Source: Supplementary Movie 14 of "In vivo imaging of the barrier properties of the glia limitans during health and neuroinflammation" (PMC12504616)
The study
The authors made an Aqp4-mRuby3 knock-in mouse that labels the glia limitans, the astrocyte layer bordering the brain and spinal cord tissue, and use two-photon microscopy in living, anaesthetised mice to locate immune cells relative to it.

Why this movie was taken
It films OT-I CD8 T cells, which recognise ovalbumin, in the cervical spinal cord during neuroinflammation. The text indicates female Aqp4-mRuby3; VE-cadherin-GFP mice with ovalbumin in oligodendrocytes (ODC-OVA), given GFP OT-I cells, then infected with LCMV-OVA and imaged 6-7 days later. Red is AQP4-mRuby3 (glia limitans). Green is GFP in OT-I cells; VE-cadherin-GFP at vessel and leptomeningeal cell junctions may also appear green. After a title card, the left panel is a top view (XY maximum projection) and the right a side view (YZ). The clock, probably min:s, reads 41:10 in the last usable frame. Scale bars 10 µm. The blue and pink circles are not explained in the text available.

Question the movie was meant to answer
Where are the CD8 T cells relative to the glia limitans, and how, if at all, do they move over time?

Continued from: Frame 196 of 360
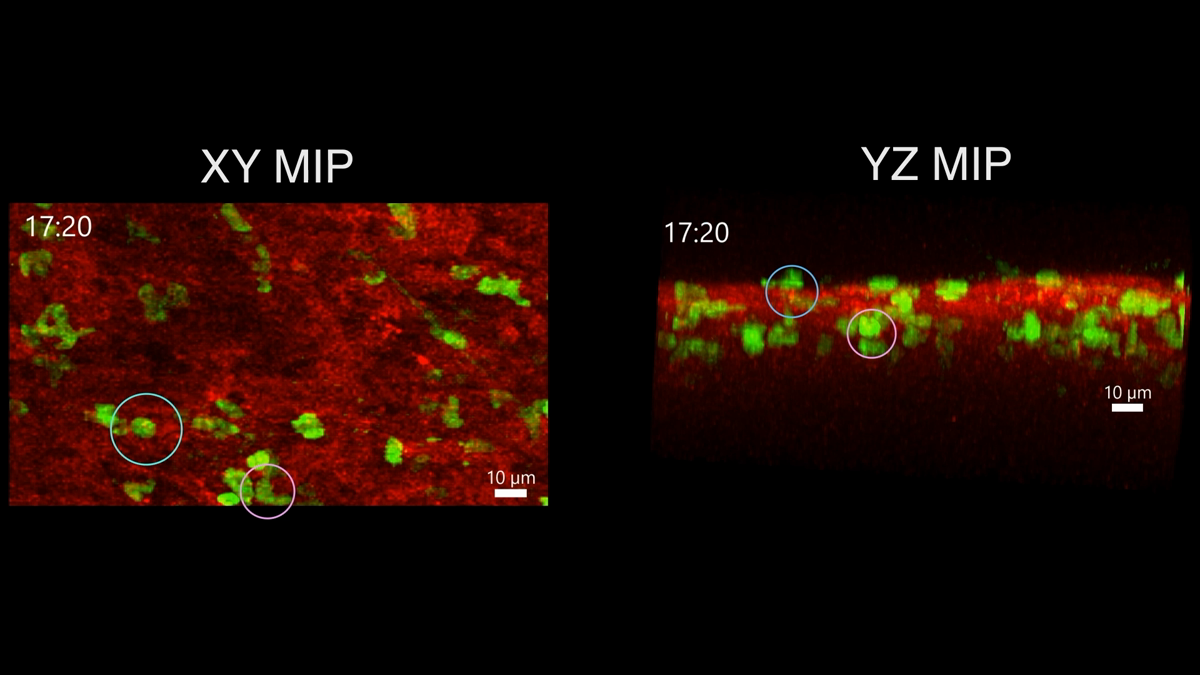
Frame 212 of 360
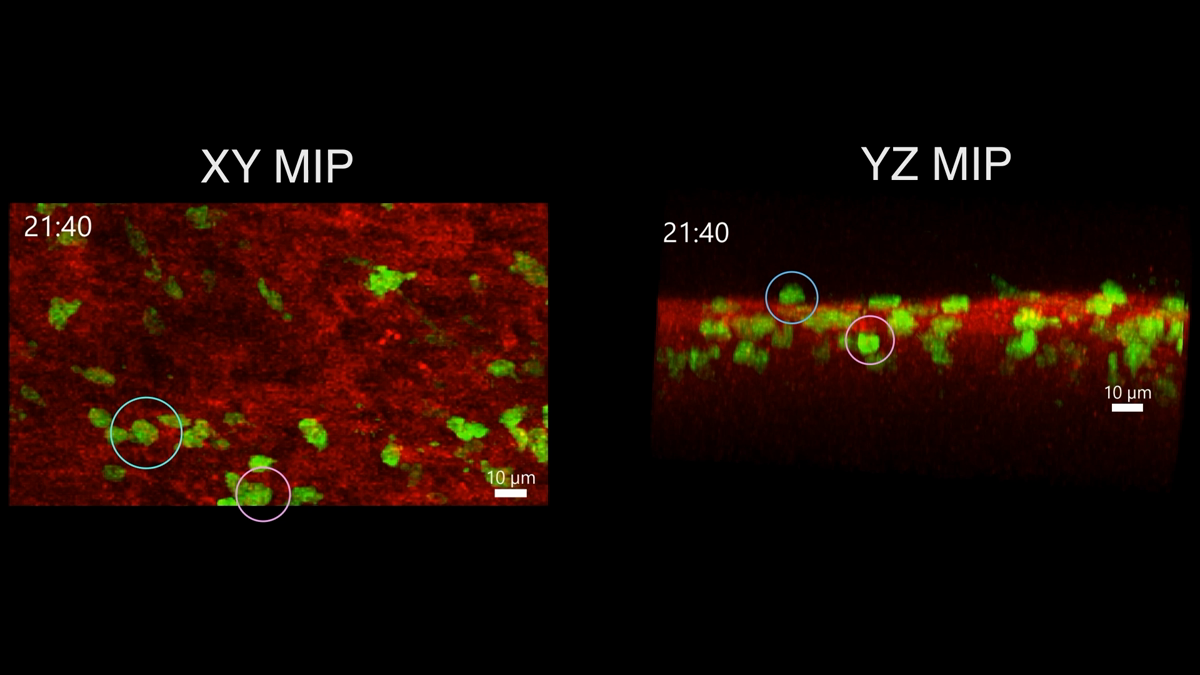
The OT-I cells remain on both sides of the glia limitans, with some settling and others crawling. The outer circled cell rounds into a dome clear of the AQP4-mRuby3 band, while broadening and becoming lobed in the top view. The overlap beneath it at 17:20 therefore did not lead to entry. The deeper circled cell becomes more compact but keeps its depth below the band, once the shared downward drift by 19:30 is discounted.

Two other cells at the outer edge also keep their places, so earlier turnover there was not universal; adhesion to the pia or basement membrane could hold them.

Farther along the border, a flattened profile lies in the outer band at 19:30, and by 21:40 a two-lobed shape straddles its meningeal edge. This could be a cell moving outward or two overlapping cells; the gap prevents a firm match. A faint oblique tuft above the band persists and is probably a fixed meningeal structure, possibly VE-cadherin-GFP.

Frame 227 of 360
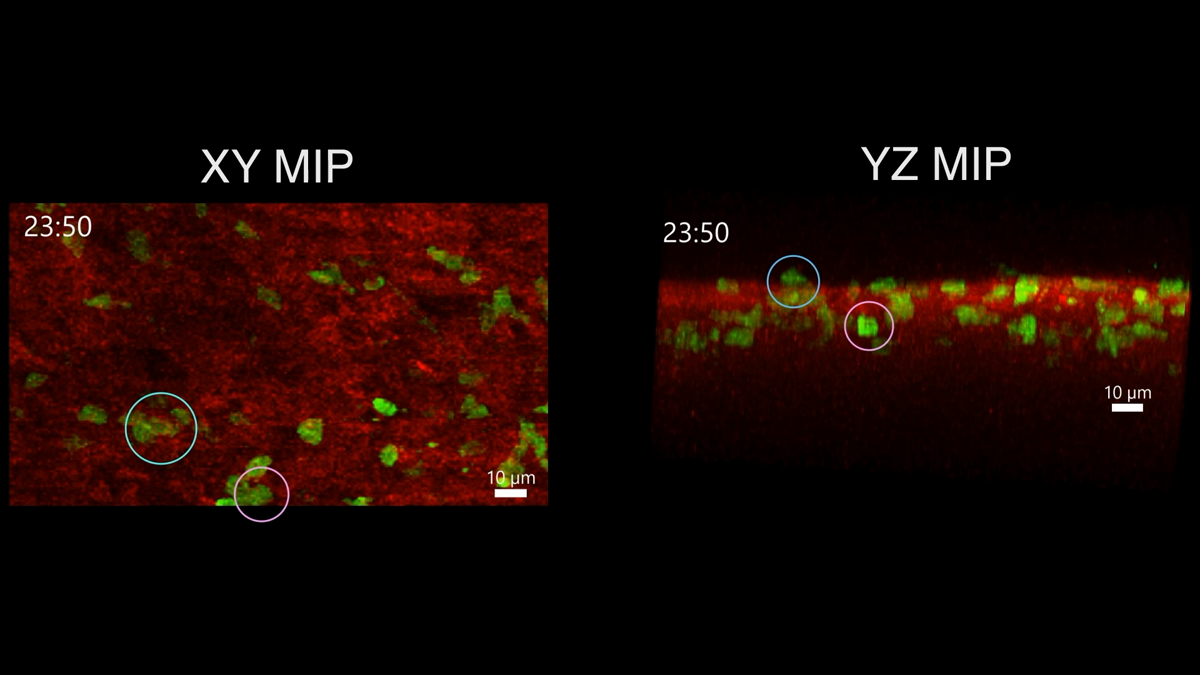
The OT-I cells keep redistributing while the AQP4-mRuby3 band stays continuous. The outer circled cell has probably flattened: its dome gives way to a dim, low profile on the meningeal face, and in the top view its site spreads into an irregular, stretched shape. It may be flattening to crawl or probe the surface. Faint GFP now lies beneath it within the band, so entry is possible again, but an overlapping cell would look the same. Its dimming says little about the cell itself, because the whole field dims at this step: other settled cells lose roughly 10-30% of their GFP, and the AQP4-mRuby3 signal and the meningeal tuft also fade.

The deeper circled cell narrows in the side view but keeps its depth, once the shared upward drift of about 6 µm is discounted. Its neighbours near the edge of the top view also stay.

Farther along, the two-lobed shape at the outer edge is gone, leaving a flattened profile and a small compact one within the band nearby. The cell could have split from a partner, crawled away or slipped inward. Another bright body now lies nearer the band's outer edge than the one seen there before, so displacement in either direction remains possible, but no complete crossing can be followed.

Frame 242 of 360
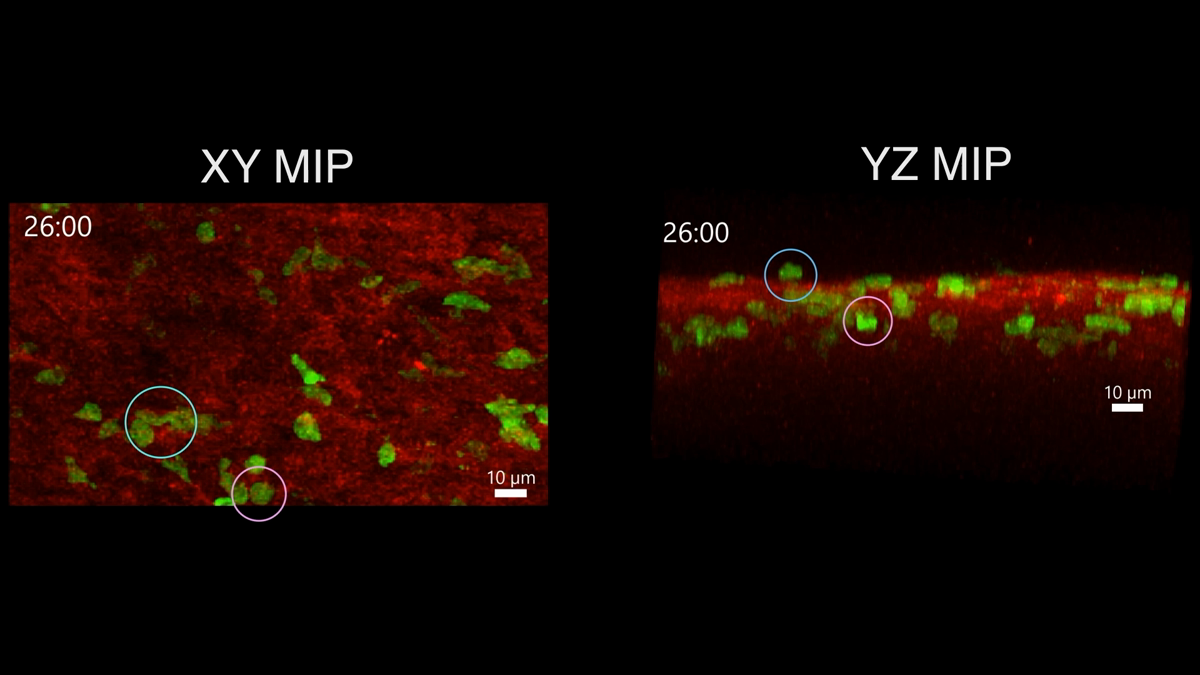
The OT-I cells keep crawling around a few anchored neighbours, and the outer circled cell again fails to enter. By 26:00 its dim, low profile has become a brighter, compact body on the meningeal face, clear of the AQP4-mRuby3 band, so the flattening at 23:50 was probably reversible spreading or probing. In the top view, GFP there forms a stretched, lobed chain; only one body stands on the outer face in side view, so the chain probably includes deeper, overlapping neighbours.

The deeper circled cell stays just beneath the band. Near the edge of the top view, what looked like one broad mass now resolves into two rounded profiles side by side, which could be adjoining cells or a lobed outline seen more clearly; division is less likely.

Two compact cells elsewhere hold their places, one at the band's outer edge and one deep beneath it, while a bright one between them leaves and an elongated pair appears nearby. Within the outer band, bright bodies also change position, but none can be followed across it. The meningeal tuft is faint but still visible above the band, as expected of a fixed structure.

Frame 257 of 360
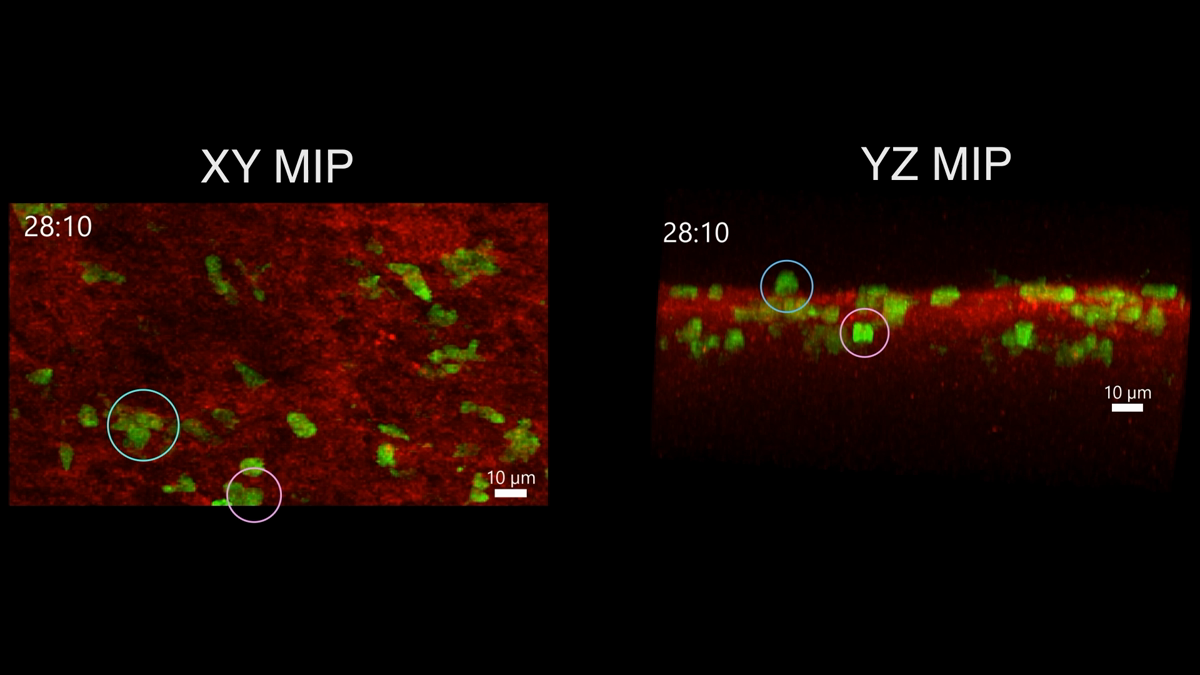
The OT-I cells keep redistributing on both sides of an unbroken AQP4-mRuby3 band, and the outer circled cell grows more prominent on the meningeal face without sinking in. Its small, low body at 26:00 has become a tall dome by 28:10, while the stretched chain seen from above gathers into a broad, lobed cluster. It has probably contracted after spreading, though overlapping neighbours may add to the signal.

The deeper circled cell keeps its depth once a downward drift of about 4 µm is discounted. In the top view, the two rounded profiles at the ringed site near the edge adjoin again, so they give no sign of cells parting. Another deep cell also holds its place but becomes taller, whereas a dim one beside it is gone.

An elongated cell now lies farther along, probably the flattened profile newly seen in the outer band; it could be crawling along the endfeet, but its origin is unseen. The meningeal tuft has moved with the band, supporting a fixed structure. No crossing is traceable.

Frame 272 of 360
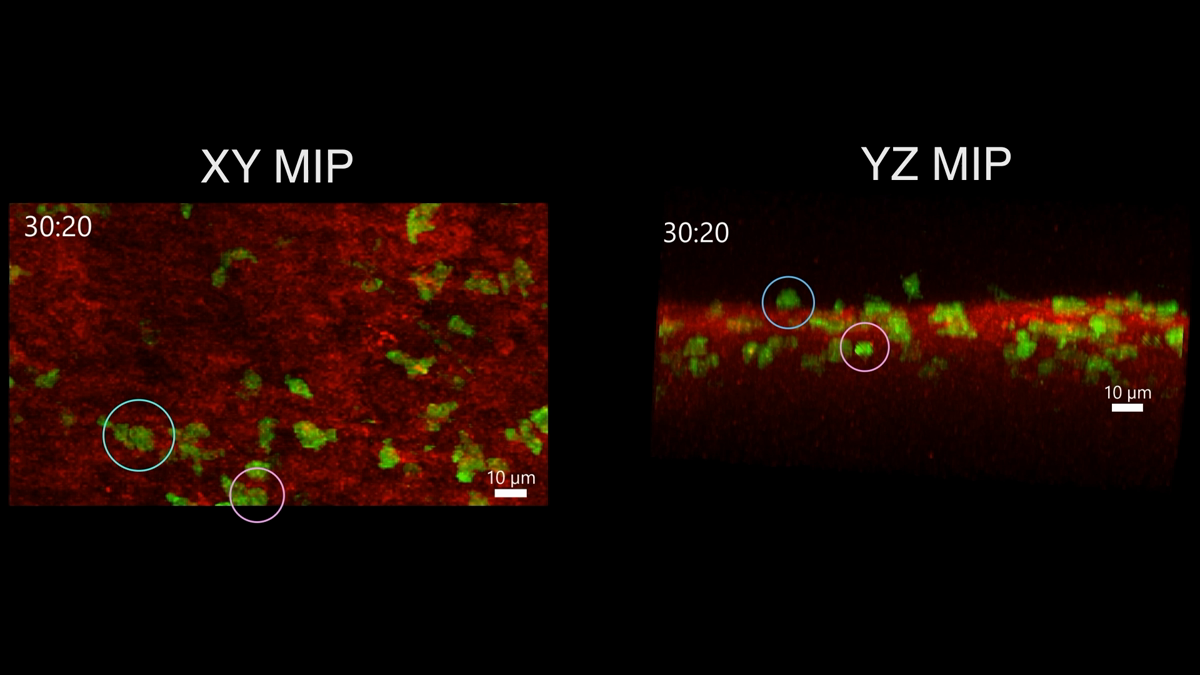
The OT-I cells reshuffle again along an unbroken AQP4-mRuby3 band, and neither circled cell changes sides. The outer one shrinks from a tall dome to a lower, dimmer mound by 30:20, while its broad cluster in the top view condenses into a shorter, lobed body. It has probably reshaped while still adhering to the meningeal face. The band and both circled cells drop together by about 5 µm, so this descent is drift. The deeper cell keeps its place beneath the endfeet and becomes more compact.

Another cell now stands clear of the band, about 15 µm farther along than the deeper circled cell, where none stood at 28:10. It could have crawled along the pia into this position or emerged from the band. Nearby, the compact cell that has long rested at the band's outer edge gives way in side view to a larger, lobed body reaching a few micrometres deeper. In the top view this site stays in place but widens and branches, so an added neighbour or an outgrowth explains it better than the resting cell leaving or slipping inward.

Deep clusters loosen and re-form farther along, consistent with continued crawling inside the cord. No crossing is traceable.

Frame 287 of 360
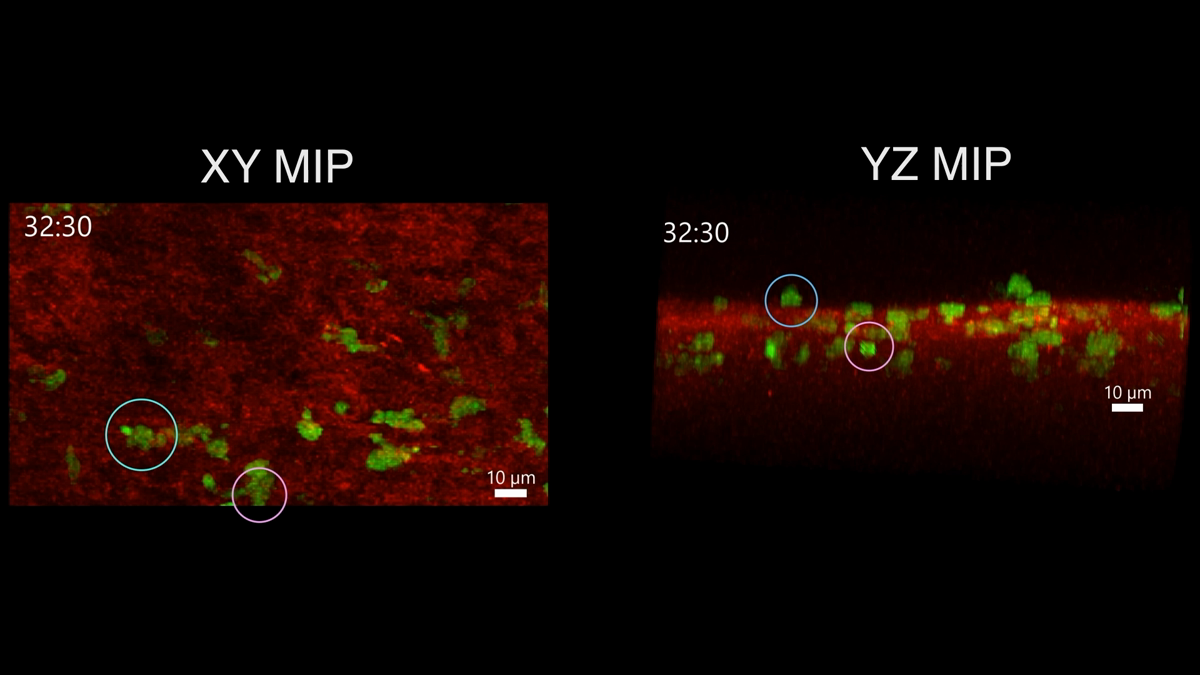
The OT-I cells on the meningeal face turn over again while both circled cells hold their sides of a continuous AQP4-mRuby3 band. The cell that stood clear just beyond the deeper circled site has gone by 32:30, and a larger outer cluster now sits about 35 µm farther along. One cell crawling that far would need about 16 µm/min, which is fast for a T cell, so a separate arrival is at least as plausible. GFP bodies lie beneath this cluster through the band and into the cord; a stack of overlapping cells could produce this column as readily as a crossing.

The outer circled cell becomes slightly more peaked but does not sink, and a small bright body now flanks its cluster in the top view. The deeper cell keeps its depth. The ringed site near the edge of the top view lengthens, and the outer-edge cell that looked larger at 30:20 is compact again, still at the band's outer edge.

Elsewhere, most cells in one group have left, and an elongated, branched shape appears nearby. A small ring-like cell stays put among them, so arrest and crawling coexist locally.

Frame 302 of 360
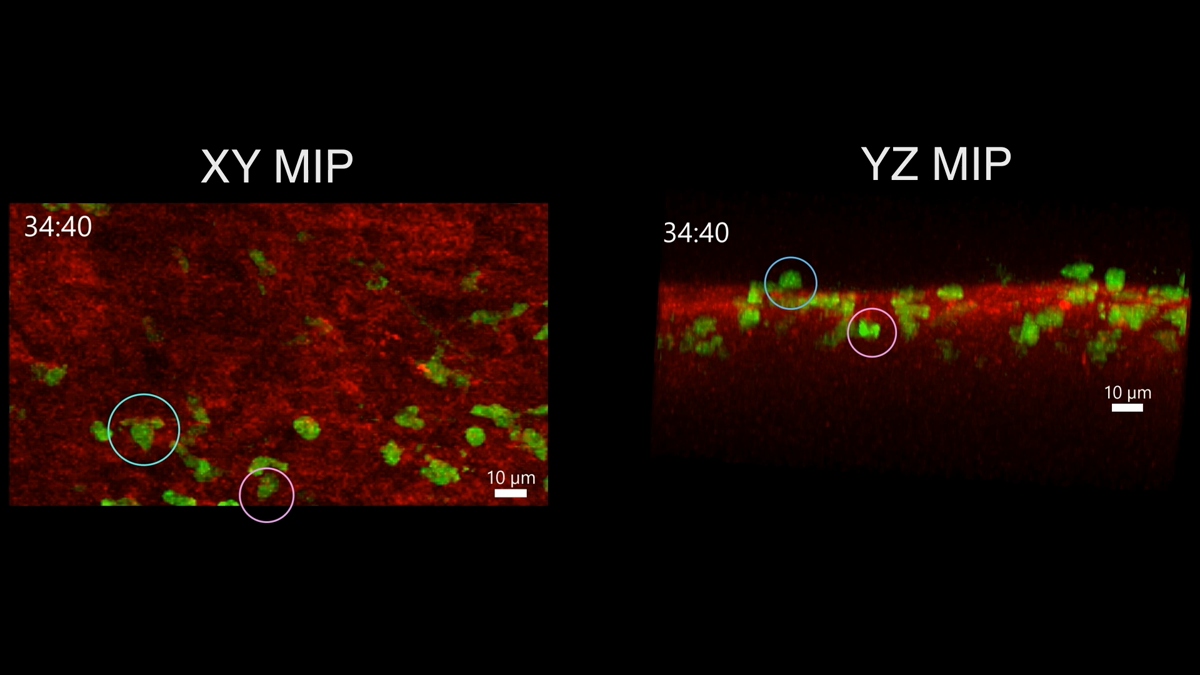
The OT-I cells on the meningeal face redistribute again, while the two circled cells keep their sides of a continuous AQP4-mRuby3 band. The outer cluster seen at 32:30 is replaced by 34:40 by a flattened cell and a compact one, both clear of the endfeet and about 20-25 µm farther along. If these are the same two cells, they crawled along the surface at roughly 10 µm/min, which is plausible for T cells. The column beneath them has broken up into an oblique chain reaching the inner band, which favours a chance overlap of separate cells over a crossing.

The whole border rises by about 5 µm, so the circled cells' ascent is drift. The outer one becomes a lower mound, and the deeper one turns two-lobed, either reshaping or overlapping a neighbour. A rounded cell in the outer band holds its place in both views, probably by adhesion. Near the outer circled cell, a new stack of GFP bodies spans the band, but overlap could again explain it.

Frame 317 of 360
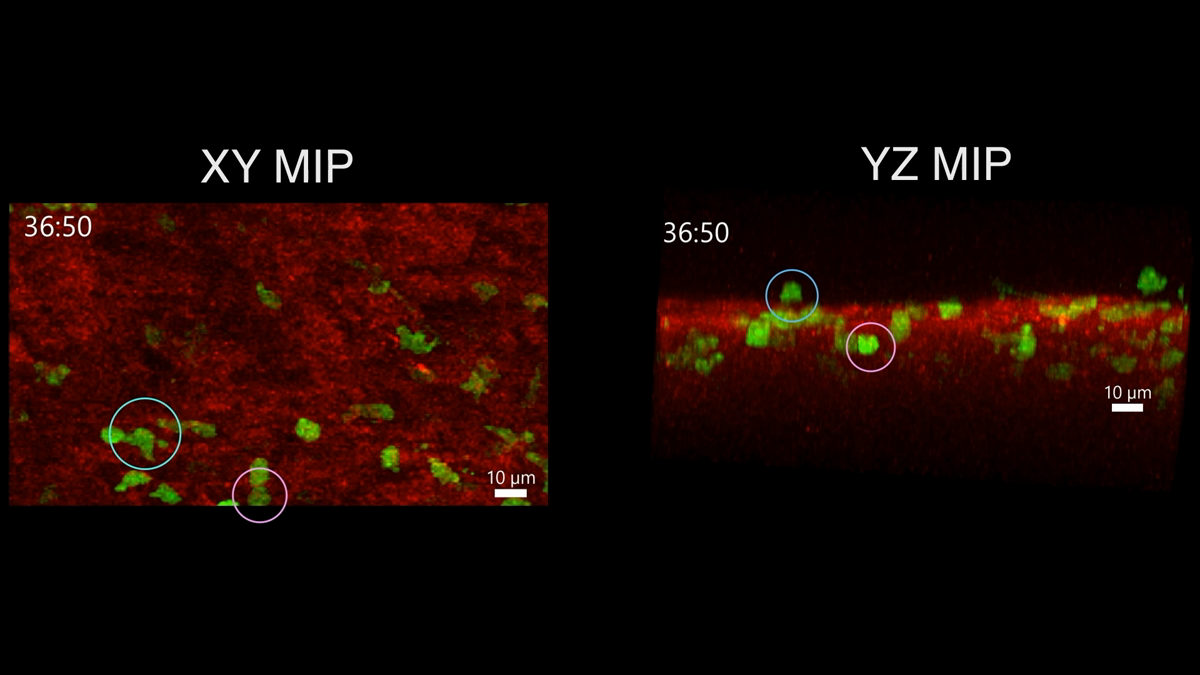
The OT-I cells keep rearranging on both sides of a continuous AQP4-mRuby3 band, while the circled cells again stay on theirs. The outer cell narrows into a peaked dome on the meningeal face and is probably contracting while still attached. In the top view it seems to touch a neighbour, but no second body stands beside it on the outer face, so this is probably overlap in depth and not contact. The deeper one changes from two-lobed to compact. Their shared descent of about 5 µm matches the band, so it is drift.

The two outer cells farther along are gone by 36:50, and a single irregular body stands clear of the endfeet about 12-25 µm beyond them. One of them may have crawled there. Elongated GFP remains in the outer band below their former site, but a body already lay there at 34:40, so this does not show entry.

The stack near the outer circled cell has lost its upper member, leaving a broader body at the band's inner edge. Inward movement is possible, but separate overlapping cells remain as likely. The oblique chain has also dispersed, leaving one upright, branched cell beneath the band, consistent with brief contacts or overlap.

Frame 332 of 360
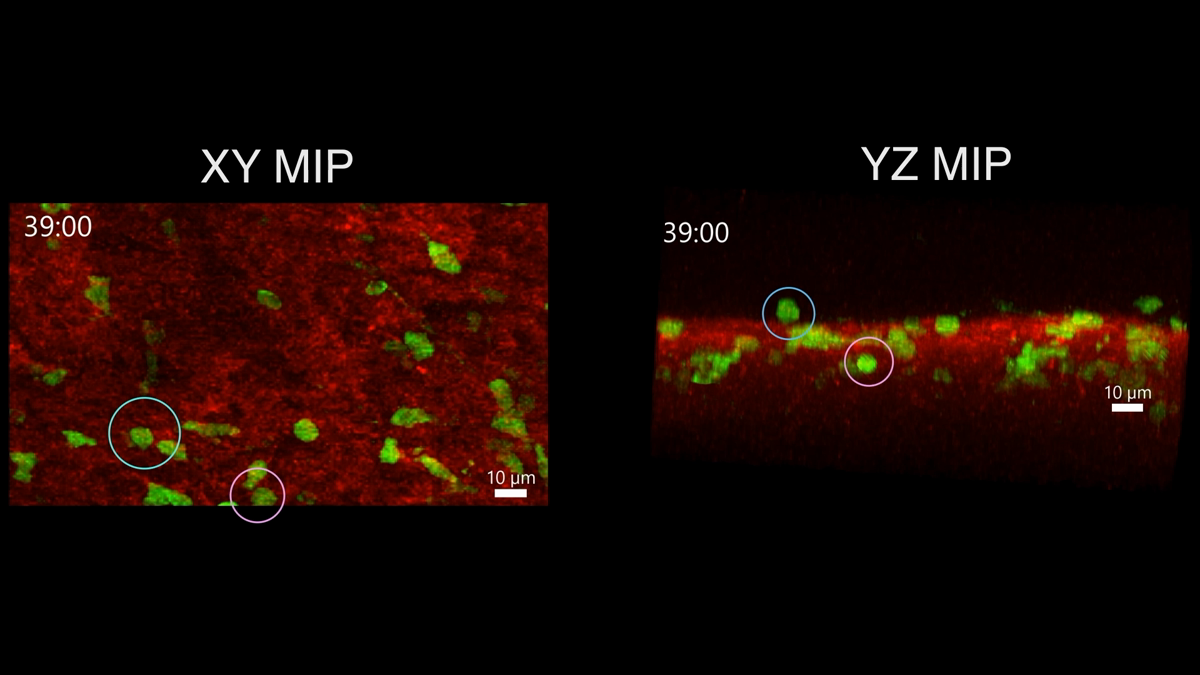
The circled outer cell rounds up on the meningeal face, and the OT-I cells beneath the border keep reorganising. By 39:00 its peaked dome has become a compact body clear of the AQP4-mRuby3 band. In the top view the lobed cluster resolves into one rounded cell beside a smaller neighbour, so part of that earlier shape was probably a transient contact or overlap. The deeper circled cell also becomes rounder and keeps its depth; both descend about 5-6 µm with the band, which is drift.

Farther along, the irregular outer cell flattens but stays near its place, so meningeal cells can pause as well as crawl. A rounded cell in the outer band also holds.

Inside the cord, the upright branched cell keeps its bright core in place while a broad, many-lobed cluster appears around it; it may be extending processes, or motile cells may be converging on a settled one. The broad body left by the earlier stack is gone, and an elongated one is brighter nearby at the inner band, consistent with lateral crawling. No crossing is traceable.

